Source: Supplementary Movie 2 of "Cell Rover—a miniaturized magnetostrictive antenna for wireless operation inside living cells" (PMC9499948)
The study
The authors make sub-millimetre antennas, called Cell Rovers, from a film of the magnetostrictive alloy Metglas 2826 MB. They test a way to place them in defolliculated stage VI Xenopus laevis oocytes, which are opaque and about 1.2 mm across, and to read them wirelessly with coils.

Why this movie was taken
It records the injection procedure on one oocyte. It is a colour optical view with no fluorescent marker; the oocyte is the large two-toned ball. Injections are done on an agarose gel plate with cell medium. The antenna is handled with magnetic tweezers on a micromanipulator, and a permanent magnet on a micromanipulator stage supplies a non-uniform vertical magnetic field. The antennas are thin rectangular plates, typically 500 × 200 × 28 µm; the size used here is not stated. Single panel; no clock or scale bar is visible in the frames supplied, and frame interval and playback speed are not given.

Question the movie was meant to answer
What happens to the antenna, and to the cell surface where they meet, during the procedure?

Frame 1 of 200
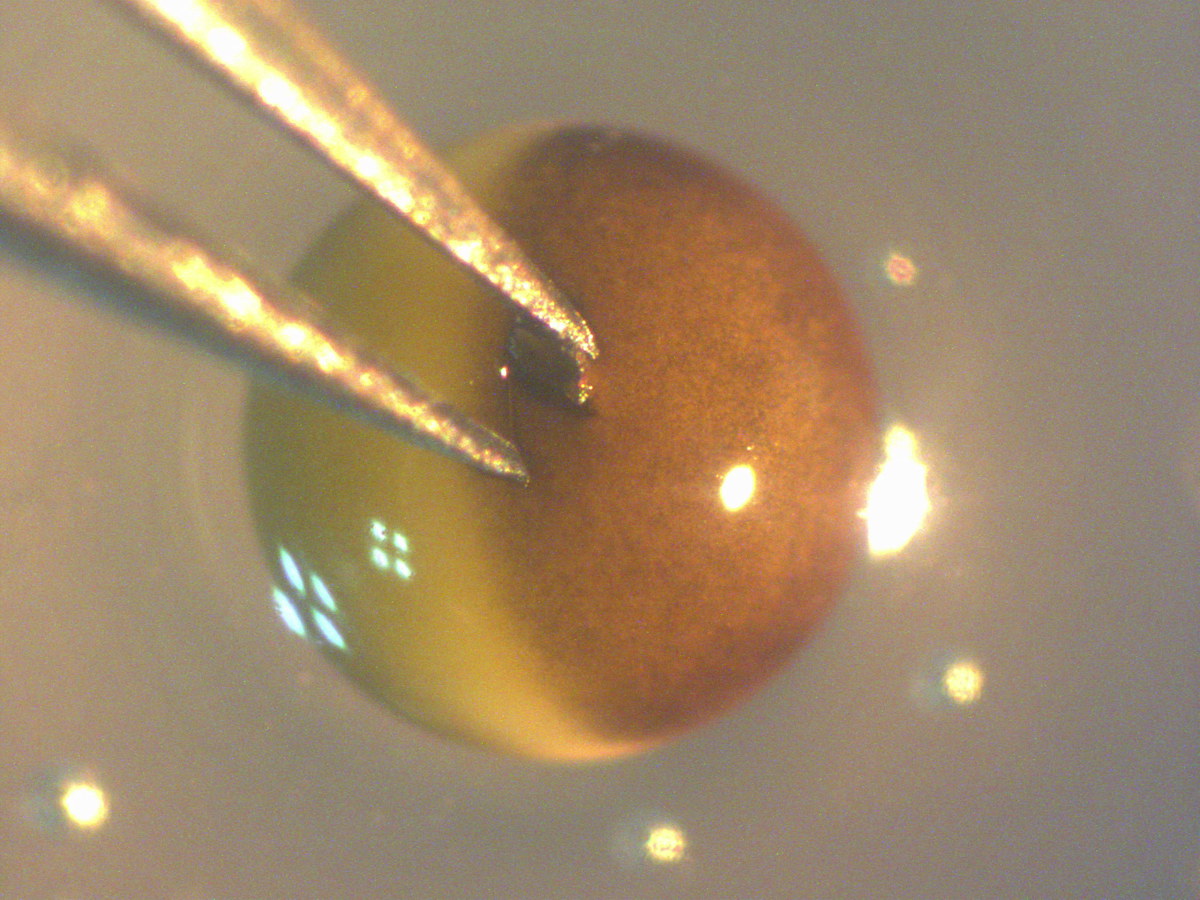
The system is a single fully grown Xenopus oocyte, normally arrested in meiotic prophase I. Its polarity shows directly: the animal hemisphere is dark because melanin granules lie in its cortex, while the vegetal hemisphere is pale and rich in yolk. From other work, the large nucleus sits on the animal side, and the surface is a microvillous plasma membrane backed by an actin-rich cortex. Defolliculation strips the follicle cells but usually leaves the thin, tough vitelline envelope (PMC5936062), so an antenna probably has to pass through envelope, membrane and cortex.

The experiment probes whether this surface can admit a rigid metal plate and then close. In other oocyte studies, calcium entering through a wound triggers vesicle fusion that patches the membrane, then an actomyosin ring closes around the hole (PMC6636100, PMC6223217); if repair fails, yolky cytoplasm leaks out.

At present the cell appears intact: its outline is round, the pigment boundary is smooth, and no cytoplasm is escaping. The tweezers hold what is probably the antenna, a small dark plate beside one tip, over the pigmented side near the equator. Fine lines run from the plate toward the other tip; they could be a fold or slit in the surface, or only the edge of the liquid film around the plate. Local darkening there could be shadow or a shallow dimple, so this view cannot settle whether the plate is only touching the surface or has begun to enter.

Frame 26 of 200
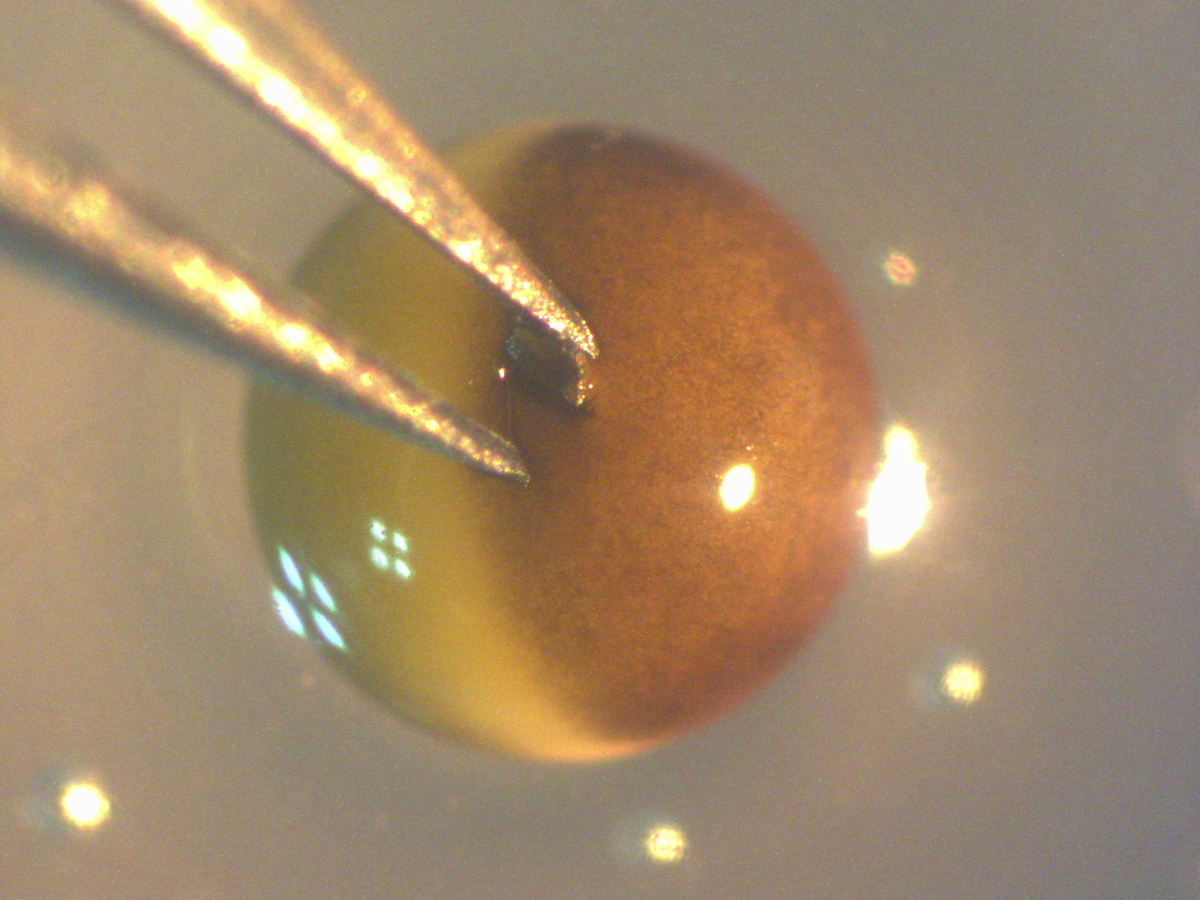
The oocyte holds its overall form through this interval: its outline stays round, the pigment boundary keeps its line, and no yolk or pigment spreads into the medium. The temporary colour shift across cell, tweezers and background alike is the camera's colour balance, not melanin moving in the cortex.

The plate also keeps its place beside the tweezer tip, with about the same area exposed, so there is no visible progress into the cell. The pigmented cortex close to it, however, creeps toward it by roughly a micrometre while the tweezers stay still and the far animal surface moves less. If real, the plate is probably already touching, and the vitelline envelope and actin-rich cortex are yielding very slowly under a small load. A slight change in the slope of the overlying medium could bend the image in a similar way.

The pigment next to the plate neither gathers nor clears. In other work, wounded oocytes draw cortical pigment toward the hole as the actomyosin ring contracts; its absence gives no sign of a wound response so far, although the plate and tweezers could hide a small breach.

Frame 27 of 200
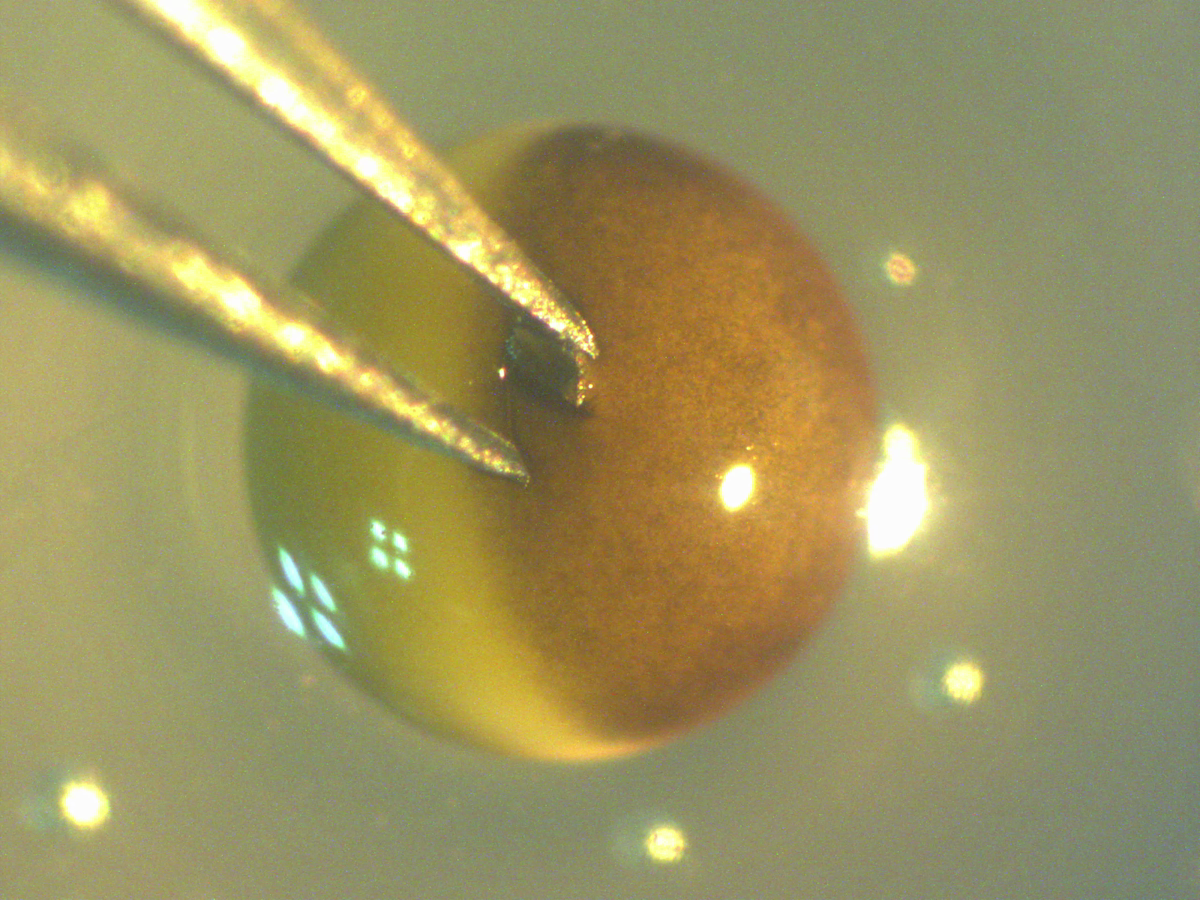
The oocyte did not visibly change over this single-frame step. Its outline and the boundary between pigmented and yolky hemispheres stay in register, and the plate shows the same exposed area beside the tweezer tip, so the antenna has moved neither into the cell nor away from it. The overall tint shifts in the medium and the tweezers as well as the cell, so it does not report pigment movement or yolk leakage.

One frame is probably too short to test the cortex: in other oocyte studies, the actomyosin ring takes tens of seconds to minutes to assemble and close. The unchanged surface therefore only rules out sudden large failures, such as a visible burst of yolk or a collapse in shape. Whether the plate is resting on the vitelline envelope, already lodged through it, or held just above remains open.

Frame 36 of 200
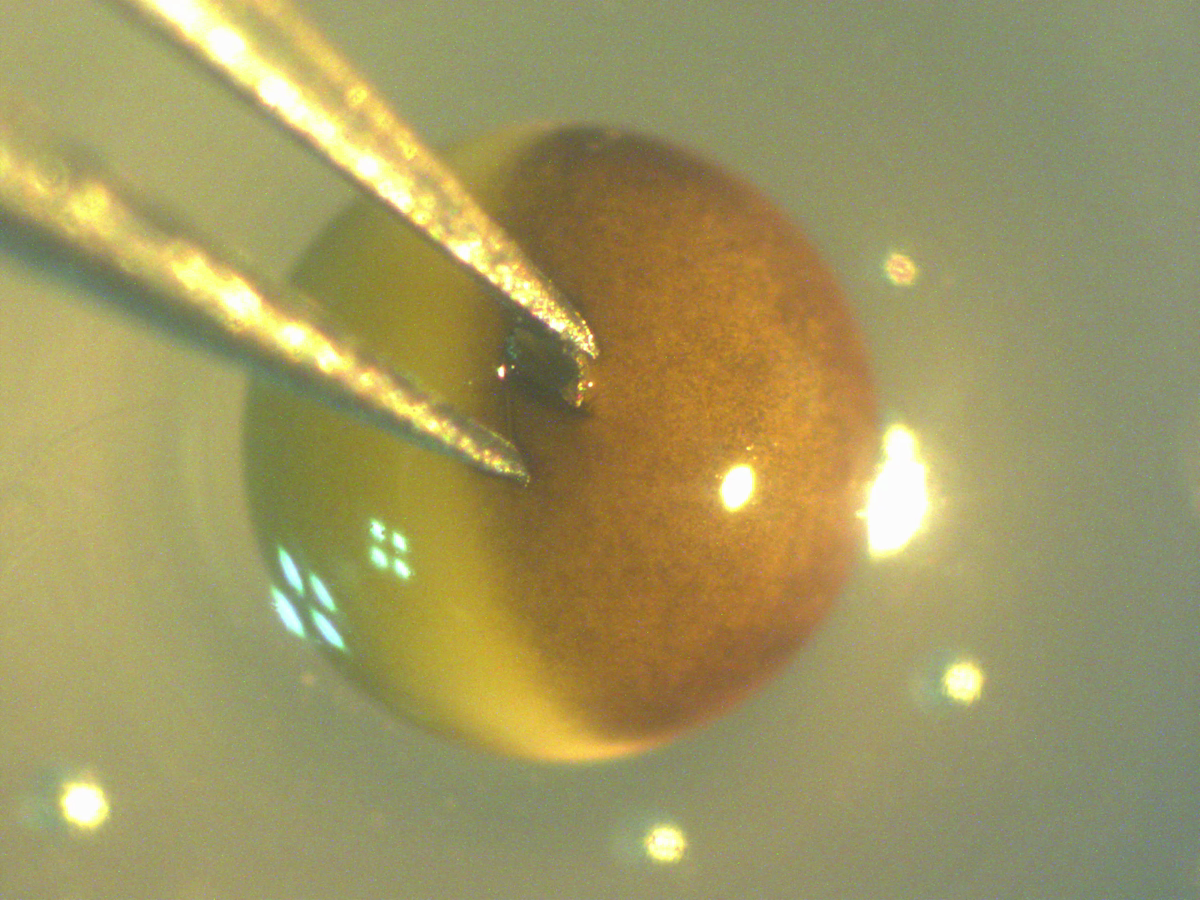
The oocyte is still mechanically quiet at the scale of the whole cell. Its outline, equatorial pigment boundary and mottled animal cortex stay in place, and the plate keeps the same exposed area between the tweezer tips, so the antenna makes no visible progress into the cell. The light glints on the cell also hold their shape and position. If they come from the cell surface rather than the overlying medium, its local curvature is steady too, which argues against a growing dent where they lie, though not directly beneath the plate.

Any load on the envelope and cortex is therefore probably small or constant. A viscoelastic cortex under sustained pressure would be expected to creep inward. The slow drift of the nearest pigment toward the plate has added up to about 2 µm since the start, which fits such creep, but it gains too little over these few frames to be told from no motion. No yolk leaks out and no pigment gathers around the plate, so there is still no sign of a wound or of its repair.

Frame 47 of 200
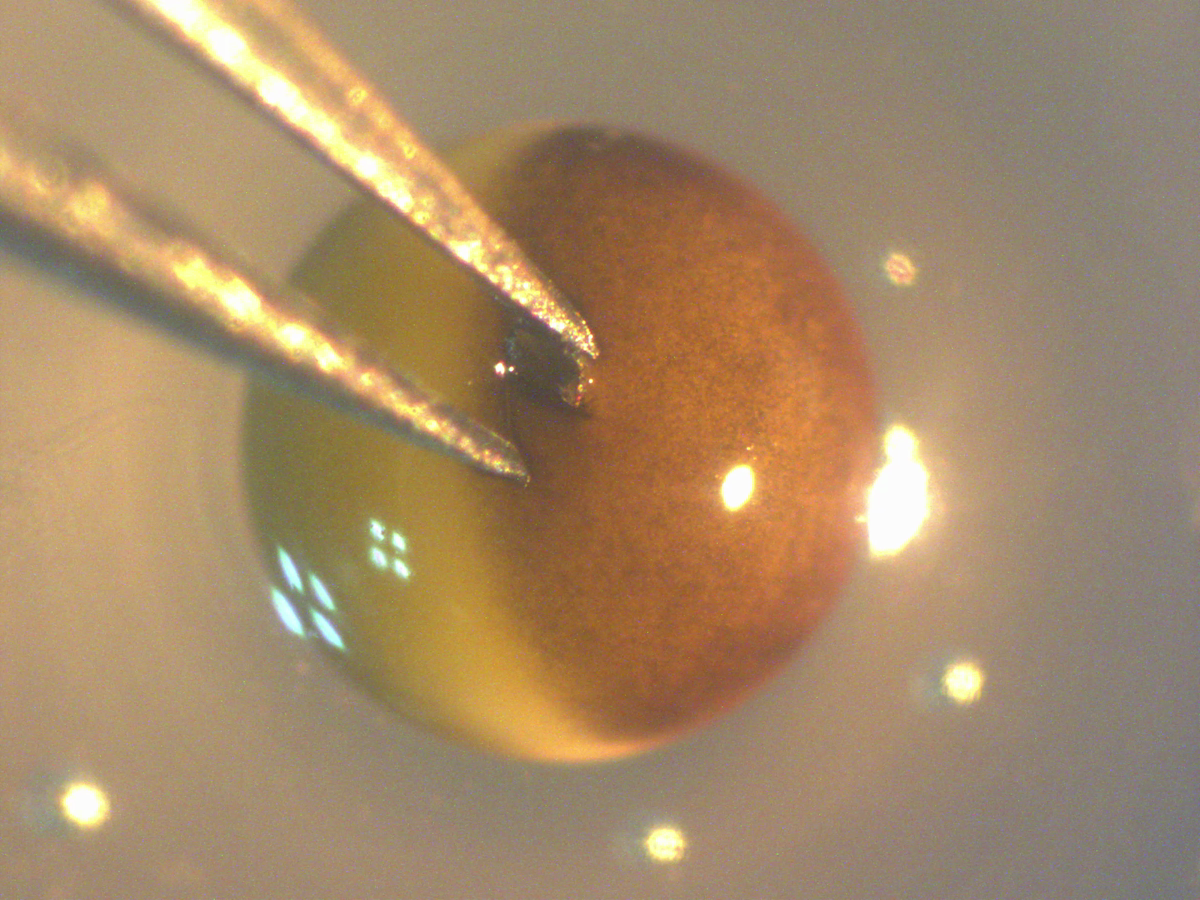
The antenna makes its first small movement, while the oocyte as a whole keeps its shape. From about frame 38 a second glint appears beside the plate, and the glints on both of its sides move a few micrometres toward the nearer tweezer shank, although the tweezers stay put. The plate is probably tilting or settling slightly, or the film of medium that wets it is changing shape. The exposed area hardly changes, so this is not entry.

The cell's round outline and the smooth margin of the yolky hemisphere match the previous frame, with nothing leaking into the medium. The colour change affects the whole field, so it is not pigment redistribution. The steady size adds little about whether the membrane is breached: other work shows that Xenopus oocytes have low water permeability and swell slowly, so a small, plugged hole might not alter volume over a short interval.

The nearby cortex shows no new pucker or pigment ring. Any load on it is therefore still being carried without visible failure, though contact beneath the plate is hidden.

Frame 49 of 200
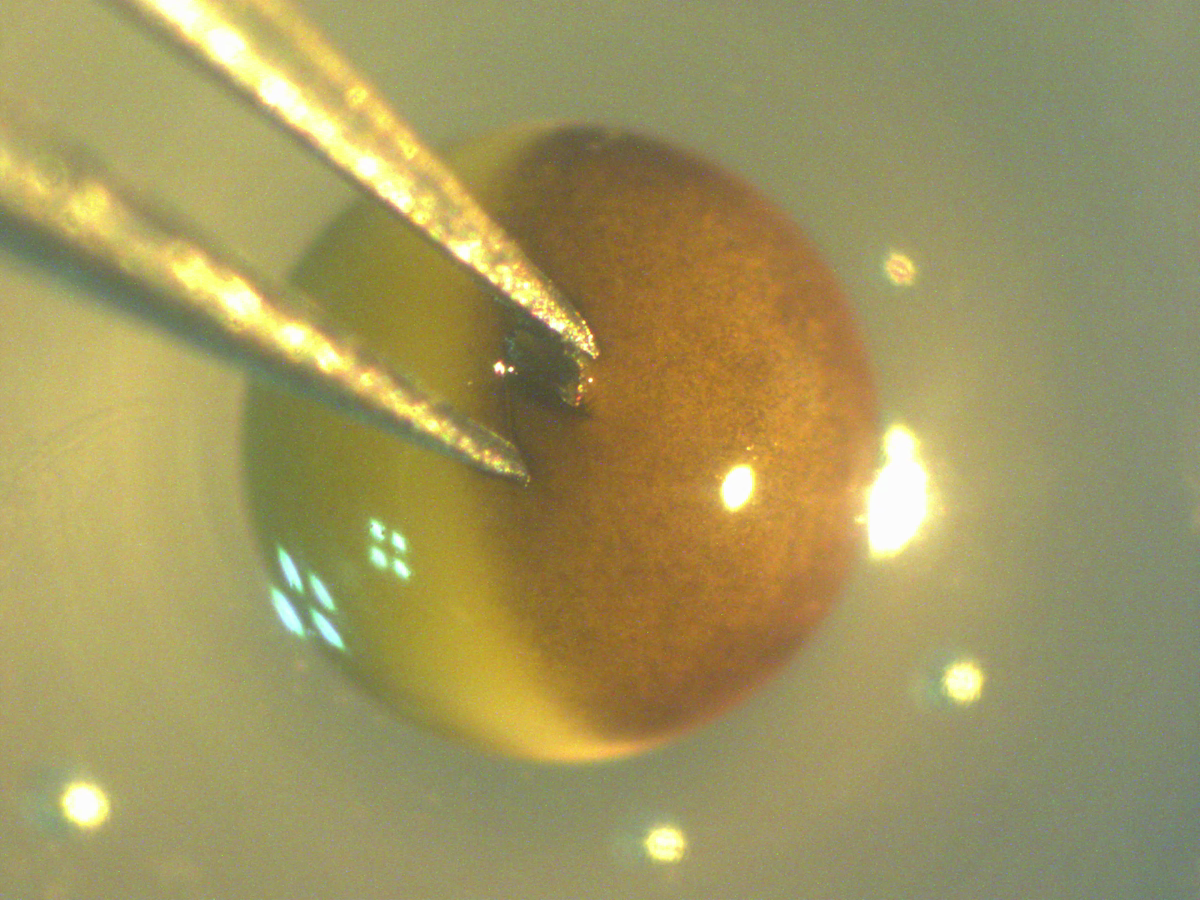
The oocyte did not visibly change over these two frames. Its rounded vegetal margin, pigment boundary and mottled animal cortex all stay in register. The antenna shows the same exposed area beside one tweezer tip, so it neither enters the cell nor pulls away, although its glints shift by another micrometre or two. The yolky half looks different only because the camera's colour balance shifted across the medium and tweezers too, so this is not a change in the yolk or a leak of it.

The plate is therefore probably still easing into a new attitude, slowly, rather than being pushed through. With so short a step, slow cortical creep or early actomyosin assembly at a hidden breach would not be expected to show. Whether the plate has pierced the surface remains open.

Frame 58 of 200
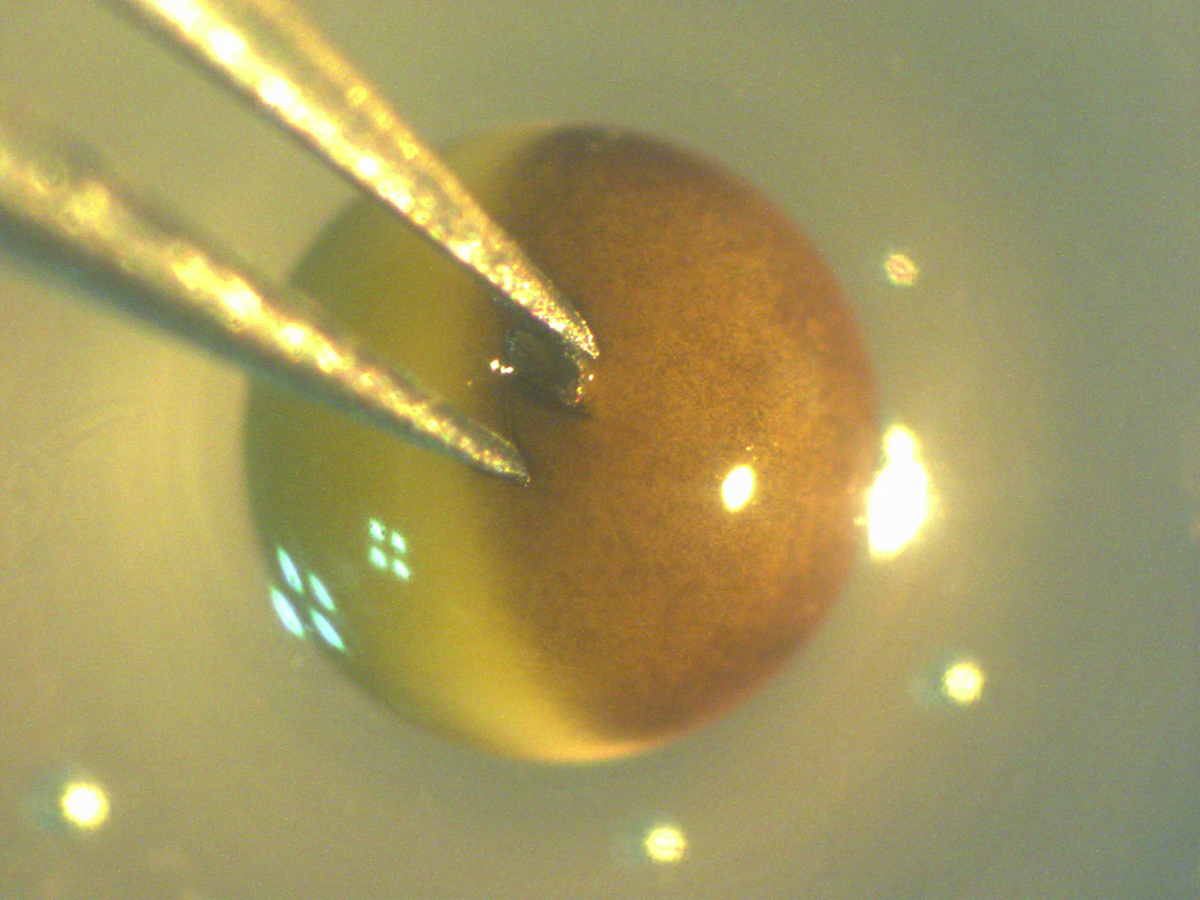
The oocyte is still holding its shape, with no visible entry or wound response, while the antenna goes on turning or settling slowly. Its outline, pigment boundary and mottled animal cortex stay in register throughout, and no yolk or pigment escapes beside the antenna.

At the plate the glints change step by step from about frame 54: the outer one moves nearly 10 µm away from the plate, the inner one grows about threefold, and one on the opposite edge climbs about 5 µm toward the upper tip, all while the tweezer tips stay put. A slow tilt of the plate, or a change in the liquid film and surface around it, could do this. The light in the medium beside the vegetal half brightens over the same frames, so altered illumination, perhaps from equipment moving nearby, may contribute. The plate's exposed area has not clearly shrunk, so this cannot be called penetration.

If the plate is pressing on the cell, the envelope and cortex resist without visible spreading strain: the nearby pigment is neither thinned nor gathered, and has crept toward the plate by only about 3 µm since the start.

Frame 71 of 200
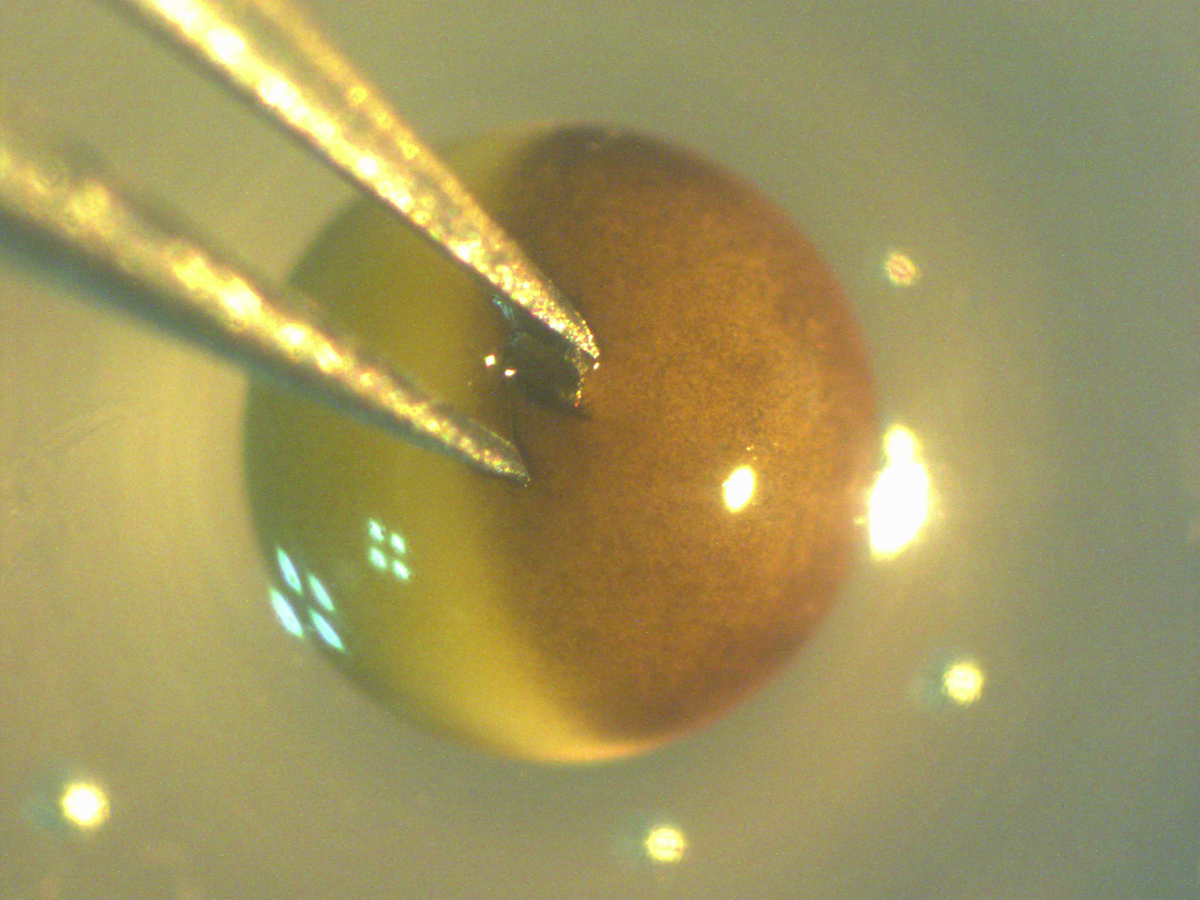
The antenna has probably shifted or tilted slightly where it meets the oocyte, while the cell as a whole stays undisturbed. Between frames 62 and 65 the glints beside the plate separate and move, a brighter patch appears near its upper end, and its lower edge looks different against the pigment. The new arrangement then largely persists, although the tweezer tips, medium and cell outline stay in place. This makes a real local movement more likely than the lighting change considered in the last note.

A changing pull from the permanent magnet could turn the plate, or the envelope and cortex could have given way a little beneath it; the view cannot separate these. The plate remains largely exposed, so this is not evidence of penetration.

The surrounding animal cortex neither puckers nor gathers pigment, and no yolk escapes. Any deformation is therefore confined to the contact site, with no visible wound response.

